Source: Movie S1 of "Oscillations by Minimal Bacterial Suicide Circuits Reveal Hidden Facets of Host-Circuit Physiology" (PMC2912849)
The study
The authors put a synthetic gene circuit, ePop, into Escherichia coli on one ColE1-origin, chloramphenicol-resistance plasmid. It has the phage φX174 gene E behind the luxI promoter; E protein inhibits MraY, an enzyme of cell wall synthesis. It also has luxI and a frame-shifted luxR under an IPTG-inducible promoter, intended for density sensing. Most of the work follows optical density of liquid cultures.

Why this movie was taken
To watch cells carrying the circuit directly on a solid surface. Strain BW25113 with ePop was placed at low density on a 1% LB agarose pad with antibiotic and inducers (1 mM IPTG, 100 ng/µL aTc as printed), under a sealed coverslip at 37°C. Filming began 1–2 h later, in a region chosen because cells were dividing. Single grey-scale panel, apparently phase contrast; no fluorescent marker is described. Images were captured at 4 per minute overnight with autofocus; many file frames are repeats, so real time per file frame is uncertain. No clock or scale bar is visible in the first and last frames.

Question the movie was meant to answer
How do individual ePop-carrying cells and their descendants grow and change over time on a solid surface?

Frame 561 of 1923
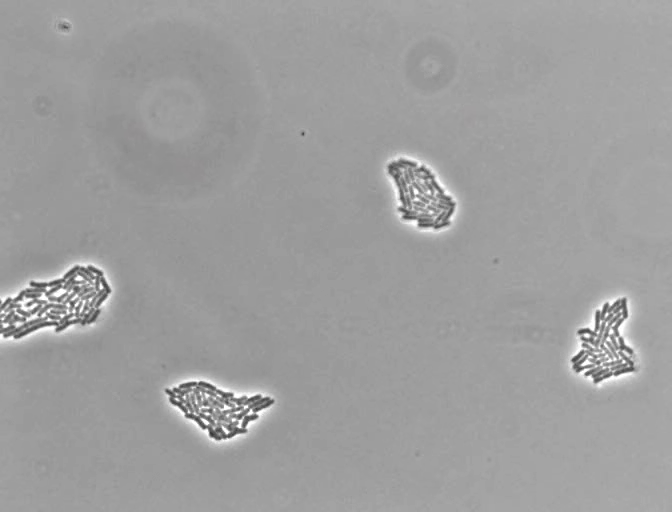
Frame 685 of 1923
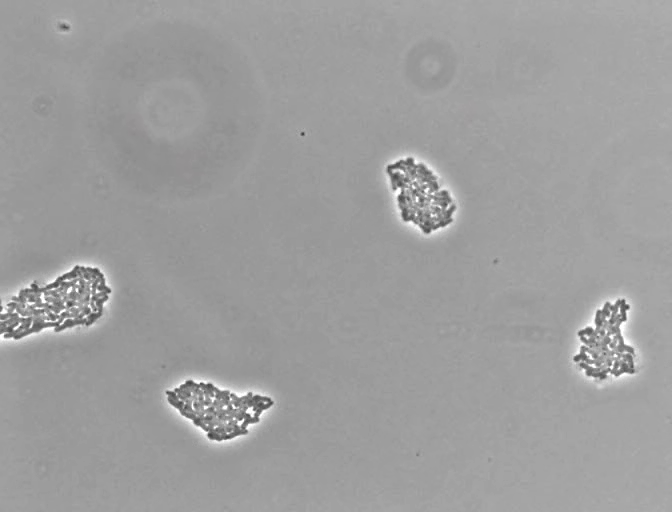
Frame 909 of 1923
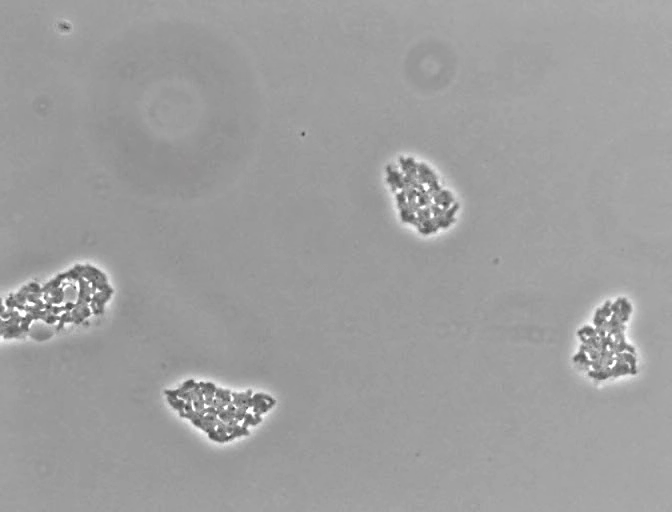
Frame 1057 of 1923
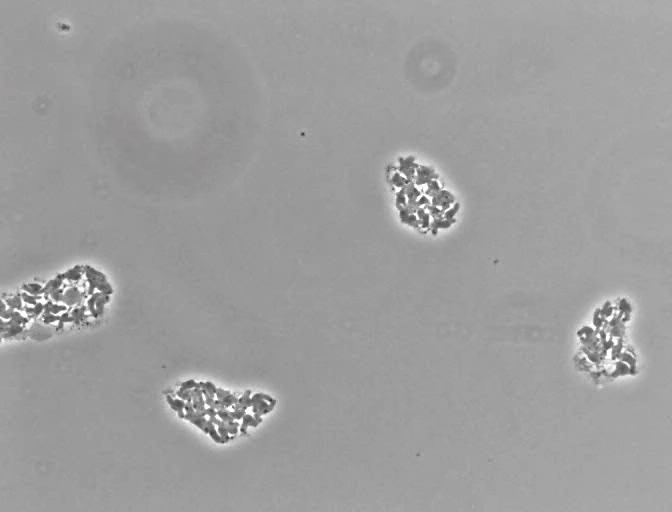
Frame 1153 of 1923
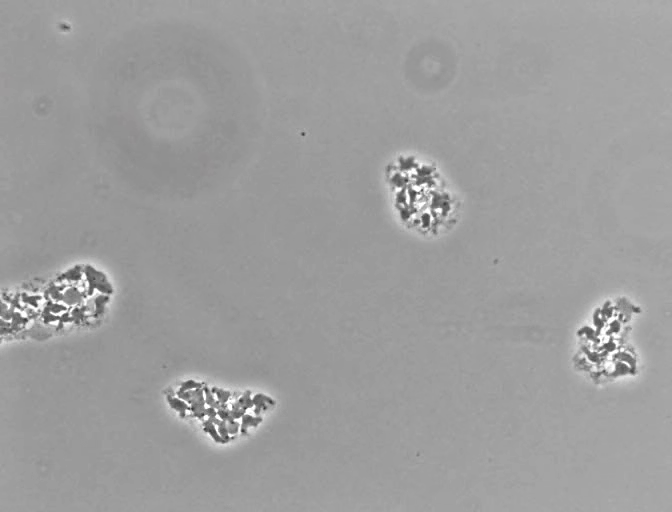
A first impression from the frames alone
Loss of rod shape and loss of cell contents are separate steps, and colonies pass through them in different orders. Seen: the lower colony is lumpy and has lost its rod files by about frames 604-659, yet stays almost uniformly dense until about 1153. The fourth colony keeps recognisable files longer but suffers early patchy lysis, between about 909 and 1057. If wall failure alone set the time of bursting, the first colony to lose shape should usually burst first. Inference: wall failure makes cells deformable, and a second factor sets when the membrane ruptures. That factor could be squeezing between pad and coverslip, support from neighbours, residual metabolism or local osmolarity. The background predicts simple E-mediated lysis, not a long deformable but intact stage.

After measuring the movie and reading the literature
Bacteria lose shape together, then empty much later
In one movie of four small E. coli colonies carrying a gene that blocks cell wall synthesis, all four lost their rod shape at nearly the same time but stayed dark and full well beyond a doubling time before emptying piecemeal; whether early shape loss affects the time of bursting could not be settled.

The test that would decide this finding, the delay from bulging to bursting in each cell, could not be run: packed cells did not segment. A patch-based substitute measures shape loss well but not bursting. Neighbouring patches agree on when shape was lost, yet not on when they burst, although single bodies cover several patches. So the apparent lack of correlation between the two times (pooled rho -0.13, n = 162, p = 0.10) shows little.

What does hold is the sequence itself, in 4 of 4 colonies. Area doubles about every 130 file frames and growth slows at about 490-550. Rods then bend and bulge. Lower is first, with a median patch loss at 553; left and right follow at 565, upper at 593. Defocus is not the cause: a blurred template still matches far above the cut-off, and lumpy cells appear in sharp frames on both sides of the blurred ones. The colonies then stay dark. In lower the dark fraction is 0.61 at frame 1000 and the other three also hold their level. Loss events do not rise during 540-700. Clear emptying runs from 789 in left to 1897 in lower.

The colony contrast is weaker than described. Lower is late to half-brighten, 1181 against 1041-1109, and 4 of 54 of its patches had burst by 1100, against 48 of 155 elsewhere. But its 10% brightening point is not late, the four colonies do not differ overall (p = 0.12), and by one criterion the median delays are almost equal, 614-676 frames. Lower already has bursts at 1021-1053, and left, not right, bursts first. With four colonies, chance is enough.

I considered fusion of neighbours, since borders fade and one body of about 390 px vanishes in one step. Counts speak against it as a general account: only 2 of 108 loss events reach 200 px, both in lower, while a single early rod is 144-180 px.

E as the cause, absence of wall, and squeezing or osmolarity as a second factor are all untested; there is no control movie. The paper says only 'synchronous growth arrest and lysis', and the figures opened show liquid cultures. Bulging and bursting are known to be separate under beta-lactams, with bulges of about 3 min on pads. What remains new is modest: a long, deformed but dense stage in packed ePop microcolonies.

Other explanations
1. Colony-level second factor (squeezing, neighbours, metabolism, osmolarity). For: lower is late by half-brightening and early tail. Against: four colonies; p = 0.12 overall; edge distance does not predict burst time (p >= 0.38, a check, same failed burst map). No named factor tested. 0.2.
2. Similar mean delay in every colony plus large random scatter. For: median delays 614-676. Against: 608-836 with the looser criterion. 0.45.
3. Focus artefact for shape loss. Against: blur control and sharp frames on both sides. Under 0.05.
4. Neighbours fuse, so the unit that bursts is not a cell. For: borders fade; a body of about 390 px vanishes between 1893 and 1897. Against: a single early rod is already 144-180 px at the same threshold; only 7 of 108 loss events after 700 reach 150 px (5 lower, 2 left, 0 upper, 0 right) and 2 of 108 reach 200 px, both in lower; the 390 px body grew from 211 px without a fusion seen; the same detector gives 63 events during growth, 1 of them >= 150 px, so it also picks up motion. 0.12.
5. Growth stop from nutrient or oxygen limits under the sealed coverslip. Does not by itself explain shape loss. 0.1, may contribute to the delay.

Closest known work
Nearest: PMC8372035 (opened, passages). Beta-lactam lysis of single E. coli, including BW25113, on LB-agarose pads: bulging and lysis are separate steps with measured bulge lifetimes, about 3 min unshocked and tens of minutes in hyperosmotic medium. Same: two steps and an intact deformed stage. Different: cephalexin, and cells imaged soon after plating. Left as new: the same separation in packed microcolonies carrying an E circuit, with a delay longer than a doubling.
PMC7991099 (opened, passages): penicillin L-forms of E. coli persist in supportive hypertonic medium; outer membrane and Mg2+ delay lysis. Different medium and device.
PMC6463199 (opened, passages): giant E. coli protoplasts by enlargement under penicillin in isotonic medium; relevant because large bodies need no fusion.
PMC7582836 (not opened, abstract): spheroplast enlargement.
Searches returned no E-driven microcolony case; they cover titles and abstracts of open papers only.

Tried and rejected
Adaptive colony mask and total darkness: too focus-sensitive after about 1100. Single-cell segmentation of packed colonies: failed. Patch burst times: two criteria tried; failed the neighbour control, so the lack of correlation is no longer used as evidence. Fusion as the main explanation: lowered after event sizes were compared with rod footprints. Areas of the lower-right body at 1477-1701 jump as neighbours join the mask and are not used. Rank order of four colonies: too few. Real time per frame was not recovered, so delays are in file frames and area doublings.

